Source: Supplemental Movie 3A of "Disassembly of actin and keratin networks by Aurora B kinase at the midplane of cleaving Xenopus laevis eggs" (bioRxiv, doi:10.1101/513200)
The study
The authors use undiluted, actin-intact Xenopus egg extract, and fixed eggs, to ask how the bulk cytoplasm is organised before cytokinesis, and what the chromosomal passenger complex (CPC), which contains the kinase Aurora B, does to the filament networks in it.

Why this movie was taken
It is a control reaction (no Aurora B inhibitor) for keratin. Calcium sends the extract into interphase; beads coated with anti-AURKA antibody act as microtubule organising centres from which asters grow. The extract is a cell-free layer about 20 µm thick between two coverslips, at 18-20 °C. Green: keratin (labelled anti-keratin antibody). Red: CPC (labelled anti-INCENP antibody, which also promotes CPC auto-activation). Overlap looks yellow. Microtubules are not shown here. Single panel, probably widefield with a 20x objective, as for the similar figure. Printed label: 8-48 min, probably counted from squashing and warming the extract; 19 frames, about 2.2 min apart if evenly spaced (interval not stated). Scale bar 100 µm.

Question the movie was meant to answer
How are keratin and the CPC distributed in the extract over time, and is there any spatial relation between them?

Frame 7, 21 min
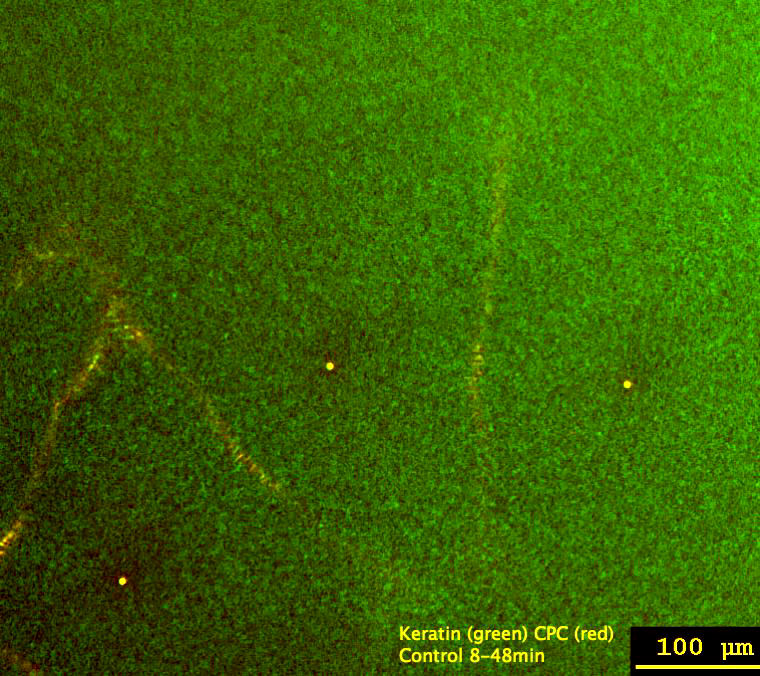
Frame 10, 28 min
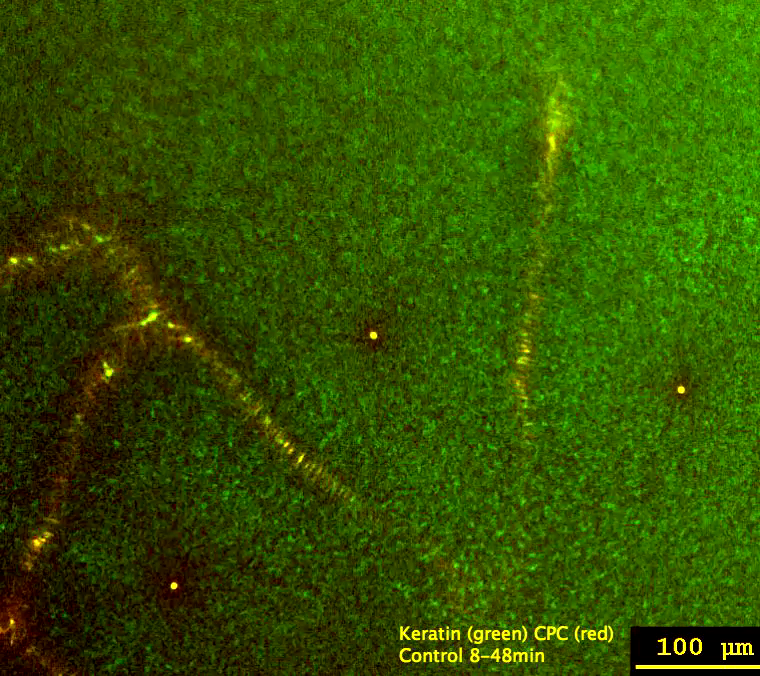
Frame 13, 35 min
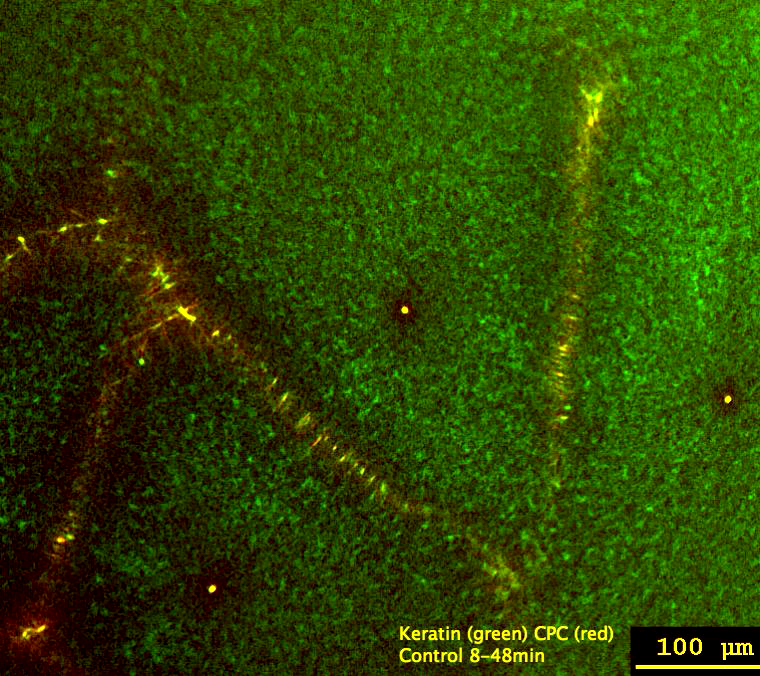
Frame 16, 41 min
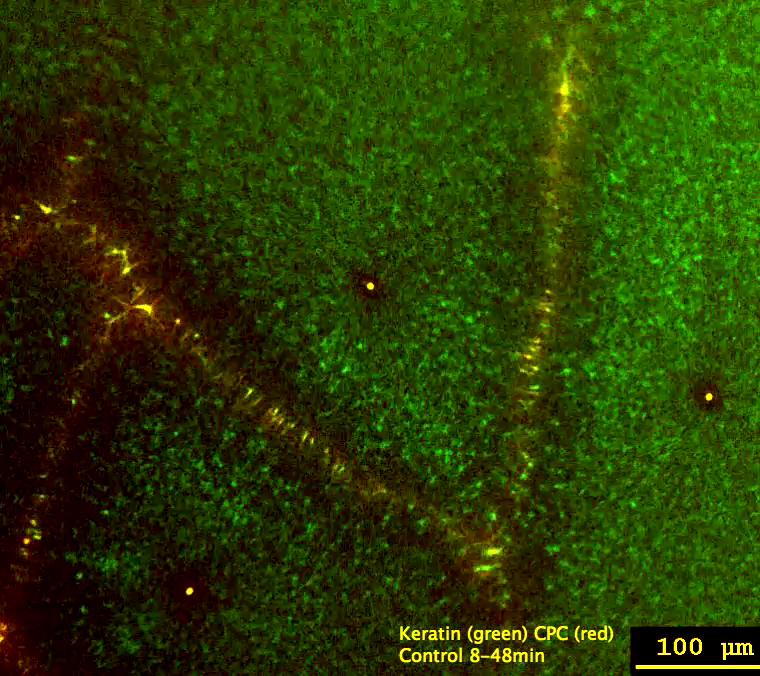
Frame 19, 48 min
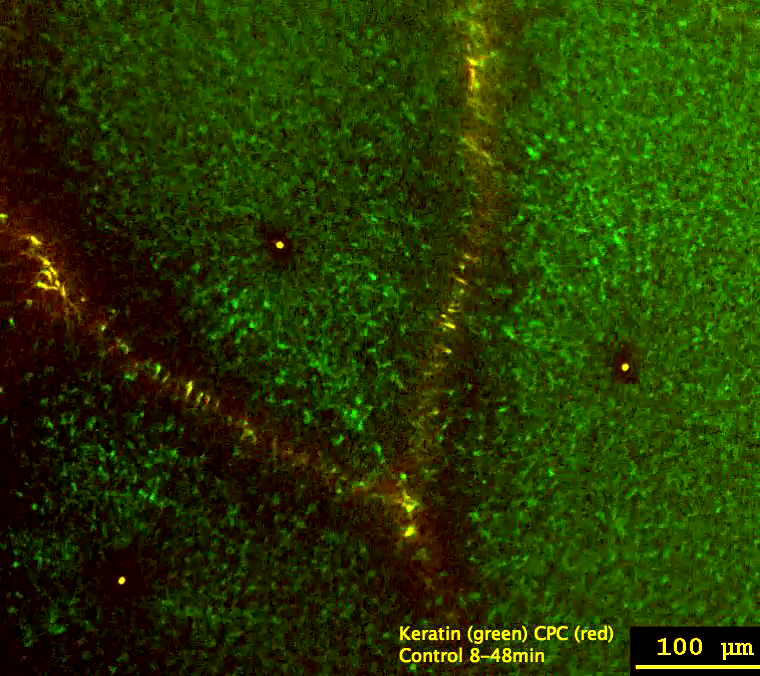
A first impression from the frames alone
The central aster slips along its boundaries at least as much as it opens across them. Seen: between 21 and 48 min the right-hand bead shifts relative to the central bead by roughly 75 µm parallel to their CPC line, but only about 50 µm across it. The central-lower pair is similar, at about 90 µm along and 50 µm across. These are my readings from the sheets. The notes treat the motion as separation. Inference: sliding antiparallel bundles that bridge the line would mainly push the asters directly apart, so a large tangential part suggests that the central aster is pulled or carried out of the wedge between its neighbours. Possible drivers are bulk flow, an unseen aster, or actomyosin tension along the boundaries. Only the across-line part can open the keratin gap directly.

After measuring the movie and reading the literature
Central aster backs out between two neighbours
In a thin layer of frog-egg extract, the central aster moves sideways relative to each of two neighbours more than it moves away from either, but leaving two neighbours at once is enough to give that pattern, and at the boundaries opening usually exceeds sliding.

What is missing comes first: no movie here separates a push by two neighbours from a pull along the bisector between them. The inhibited movie with beads that I measured (Movie 4) has no matching geometry. What follows is motion, not force.

Three asters in Xenopus egg extract are separated by two CPC lines that form a V below the central one. From 21 to 48 min the central bead moves 55 µm along and 72 µm perpendicular to its axis with the right bead, and 58 and 89 µm for the lower bead. The right and lower beads keep their distance. The first reader's bead measurement holds on 2 of 2 lines.

Calling this slip along the boundary is only partly right. The lines turn in opposite senses, and in a line's own frame nearly all the net change is opening, though the gel need not turn with the line. Keratin PIV, checked against beads and synthetic motion, gives the local jump: 62 µm opening with 42 µm sliding, and 73 with 53. In the closest ring the right line hardly slides (40/14), while the lower one ties (53/49).

In independent Movie 1B, opening exceeds sliding at 4 of 6 lines, one ties and one is opposite. Together, opening is clearly larger at 6 of 8 lines at 30-60 µm. Local slip is nevertheless visible at some lines: the T-U line of Movie 1B has 32 of 48 µm of its sliding in the closest ring. One tested bead position is poorly followed by that tubulin PIV, so two of its lines are less safe.

The inference that a large tangential part calls for an extra driver fails on geometry. Separation from two neighbours sums along the bisector, which is oblique to both lines. The predicted direction matches within 3 deg in Movie 3A; the matching tangential/axial ratio follows from that direction and is not a second proof. The rule misses by 74 deg before the lines form. In Movie 1B it succeeds for 2 of 3 asters, within 6-21 deg when the neighbours of the V are counted, and fails for one that hardly moved. Bulk flow fits 8-15 min, but later drift reverses without reversing the relative motion.

The source paper shows such asters in stills (Figures 1 and 2) and draws only straight separation (Figure 6B). Pelletier 2020 already describes separation, regular spacing and deformable asters on pair axes. What remains new is the along/across split for an aster with two neighbours. Tracking three-aster groups with myosin-II or dynein inhibited would test the force.

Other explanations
1. Bulk flow carries the aster. FOR: 8-15 min motion is mostly tangential (48 and 40 µm) and late steps deviate. AGAINST for 21-48 min: drift reverses at about 35 min without reversing the relative motion; correlation of drift speed with relative speed 0.10, with signed x drift 0.37 (12 steps). 0.12.
2. Pull from an unseen aster or actomyosin tension (first reader). Not excluded: indistinguishable here from two pushes. But a large tangential part is not evidence for it. 0.2.
3. Rigid rotation. AGAINST: bead pairs and lines turn in opposite senses while L-R turns about 2 deg. Less than 0.02.
4. Real local slip at CPC lines as a contributor. FOR: much of the bead-to-bead tangential motion is already present in the closest ring at CL (49 of 96 µm) and at T-U of Movie 1B (32 of 48 µm). AGAINST: CR 14 of 78 and U-R 19 of 59 µm are nearer to spread shear. Mixed, 0.5 that some lines slip.
5. Artefact. AGAINST: bead positions agree within 1 px in Movie 3B and PIV agrees with beads.

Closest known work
Nearest: PMC7759381 (Pelletier 2020, eLife), opened by keyword. Same: same extract; MTOCs with CPC-positive zones move apart; Delaunay neighbours become more regularly spaced; networks co-move by PIV; the region near the zone moves about 20% faster than the MTOC, in line with keratin opening 62-73 µm against bead opening 46-58 µm here; inward flow along the zone. Differs: velocities are projected on the axis of a pair; in the passages read I found no along-line split. New here: only that split for an aster with two neighbours, with local jumps at the lines.
PMC13640693 (2026 preprint), opened by keyword: Aurora B fluidizes the midplane and myosin-II drives flows away from it, with compensating inflow along it; sister asters, no relative sliding of asters found.
PMC12516129, PMC5207775, PMC10911390: titles and openings only. Five searches found no report of asters sliding along CPC lines.

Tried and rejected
My first reading, that boundaries open sharply and tangential motion is always spread through the asters, was narrowed: CL ties in the closest ring, T-U slips near its line, T-L slides more than it opens. The line frame makes slip almost vanish, but it removes line turning that the gel does not fully share, so it is not used as proof. Tubulin PIV in Movie 1B is weaker: it agrees with bead motion to about 5 px in total for T, U, R and B, but underestimates L (9.5 of 20 px), so T-L and L-B are less safe. B-U opens by only 18-39 µm at the line against 70 µm bead to bead, unlike Movie 3A. Rigid rotation and drift were rejected. Stripe tracking was not done.

